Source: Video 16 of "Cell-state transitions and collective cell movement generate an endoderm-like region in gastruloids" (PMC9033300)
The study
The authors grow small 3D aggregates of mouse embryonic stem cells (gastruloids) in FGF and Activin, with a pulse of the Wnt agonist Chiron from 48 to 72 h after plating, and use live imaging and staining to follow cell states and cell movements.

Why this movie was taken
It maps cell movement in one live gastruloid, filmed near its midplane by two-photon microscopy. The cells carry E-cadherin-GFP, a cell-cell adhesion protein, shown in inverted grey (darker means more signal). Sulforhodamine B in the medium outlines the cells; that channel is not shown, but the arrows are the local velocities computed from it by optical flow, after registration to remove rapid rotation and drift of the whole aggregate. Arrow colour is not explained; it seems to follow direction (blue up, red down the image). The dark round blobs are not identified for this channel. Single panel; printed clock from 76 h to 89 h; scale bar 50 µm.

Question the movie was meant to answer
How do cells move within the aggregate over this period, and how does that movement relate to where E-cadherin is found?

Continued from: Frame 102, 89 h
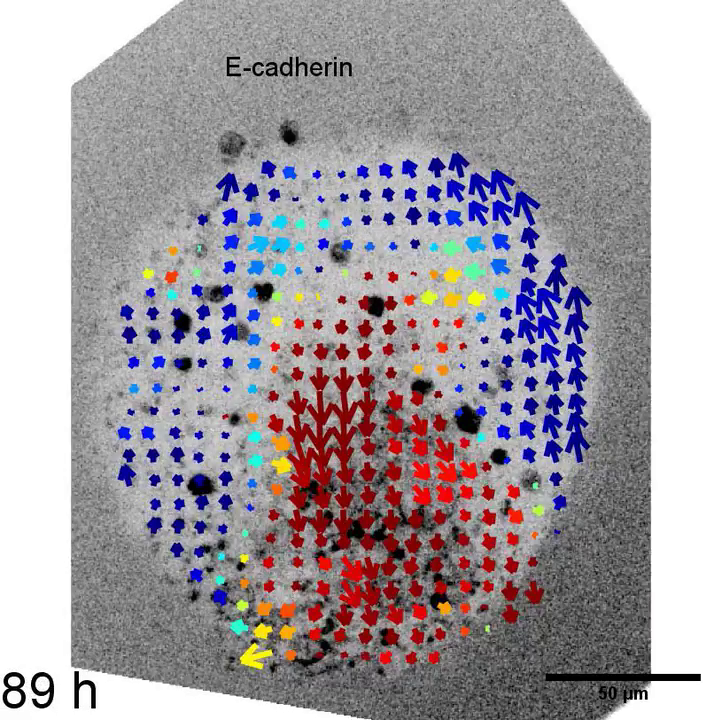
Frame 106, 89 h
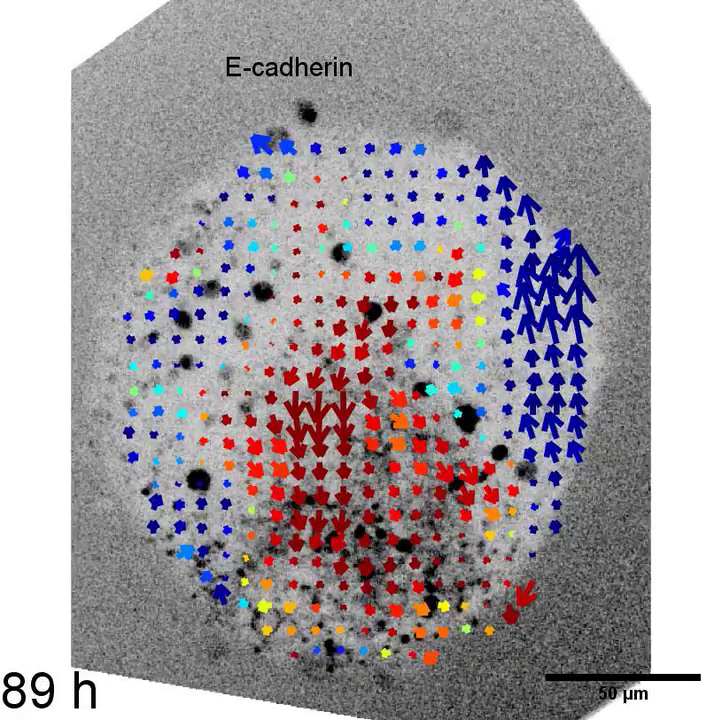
The circulation persists to the end of the movie, but its fast parts contract to two places: the descent just left of the midline and the upper right flank. Upper-right interior cells now turn down and inward more strongly, while cells left of the column enter it at mid-height. The burst toward the lower rim fades, and left-flank movement becomes short and mixed. The lower-right turn partly reconnects: cells fan outward, slow and meet a weak climb beside them, although cells at the rim just below still descend.

E-cadherin mesh stays concentrated in the lower half without becoming clearly denser, and descending cells are fastest at its upper edge, slowing within it. Cohesive cells may be packing together at this pole, but nearness to the rim or a changed plane could give the same picture. Overall, an E-cadherin-bearing region mostly descends while E-cadherin-poor flanks climb, with speed varying in pulses. The order matters: the upper half lost most of its E-cadherin before this circulation became steady, and the signal in the lower half rose while it ran. This fits local loss followed by flow-assisted gathering of adhesive cells, without showing whether adhesion differences cause the flow.

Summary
In this gastruloid, E-cadherin became restricted to one pole, and E-cadherin-bearing cells and their E-cadherin-poor neighbours came to move as opposed domains. At 76 h, E-cadherin formed a patchy interior mesh, strongest in an off-centre cluster, and coherent motion was mostly a short-lived rim stream. Between about 79 and 82 h the upper half lost roughly half or more of its junctional signal while the lower half kept its own, so polarisation began while flows were still moving and reversing. An interior stream ran opposite to a climbing flank by 80 h, but steady circulation came only from 84 h: E-cadherin-bearing cells mostly descended while the right margin climbed fast, and the left flank joined intermittently from 85 h, giving two partly closed swirls. Signal in the lower half then rose by more than a third. By 89 h the upper region and right flank were poor, and the section had begun to lengthen along the flow axis.

E-cadherin junctions couple neighbouring cortices, so adhesive cells could move and gather together while looser neighbours slide past. In mixed stem-cell aggregates, E-cadherin-deficient cells first envelop adhesive ones, although that arrangement can later reverse (PMC7788919). Tension differences could probably sustain the circulation, but neither forces nor individual cells were followed. Local loss of E-cadherin, transport and different cells entering the plane could all contribute to the polarisation.

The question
Partly answered. Cells move collectively in pulsed, recirculating flows, the fastest at roughly 10 µm per hour: disorganised at 76 h, opposed at 80 h, lopsided at 84 h, and clearest at 85-89 h. Direction follows E-cadherin loosely at about 79-80 h, hardly at 82-83 h, and again from 84 h, when the mesh lies mostly in the descending domain and the poor flanks mostly climb. Descending cells above the mesh at 89 h carry little E-cadherin, and its level predicts speed only weakly. Much of the asymmetry arose before the steady flow, so flow alone cannot have created it, though it may have reinforced it. Another gastruloid of this study, with a T-Bra reporter, shows the same central descent between climbing flanks at 84-89 h. One optical section of one aggregate cannot show closed three-dimensional circulation, or whether adhesion causes the flow.

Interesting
1. The section grows from about 160 µm each way to about 193 µm along the flow axis and 179 µm across it, with the extra length appearing mainly in the last hours. Proliferation probably contributes to growth, while the extra length may be the start of axial elongation; modelling shows that cell crawling with differential adhesion can produce such elongation (PMC10866519). The change in size and shape is fairly certain; its cause is not. Volume imaging with a nuclear reporter, with and without division blocked, would test this.

2. The right-flank climb stays faster than the left in most late frames. Uneven tension or cell state around the margin could bias the circulation, as could an oblique section or residual rotation. In the T-Bra gastruloid both flanks climb fast by 86-89 h, so the asymmetry is probably not a general feature. Whole-volume tracking across many gastruloids, with local laser ablation, would help.

3. Compact dark bodies, mainly peripheral at 76 h, also appear within the lower E-cadherin mesh by 89 h. In the companion recording of this gastruloid, about a third to nearly a half of those checked coincide with sulforhodamine-filled bodies, so many are probably dying cells or debris rather than E-cadherin-rich structures. Their changed distribution is moderately certain; whether flow carried them or they formed there is unknown. Caspase reporters, membrane labelling and tracking could distinguish these.

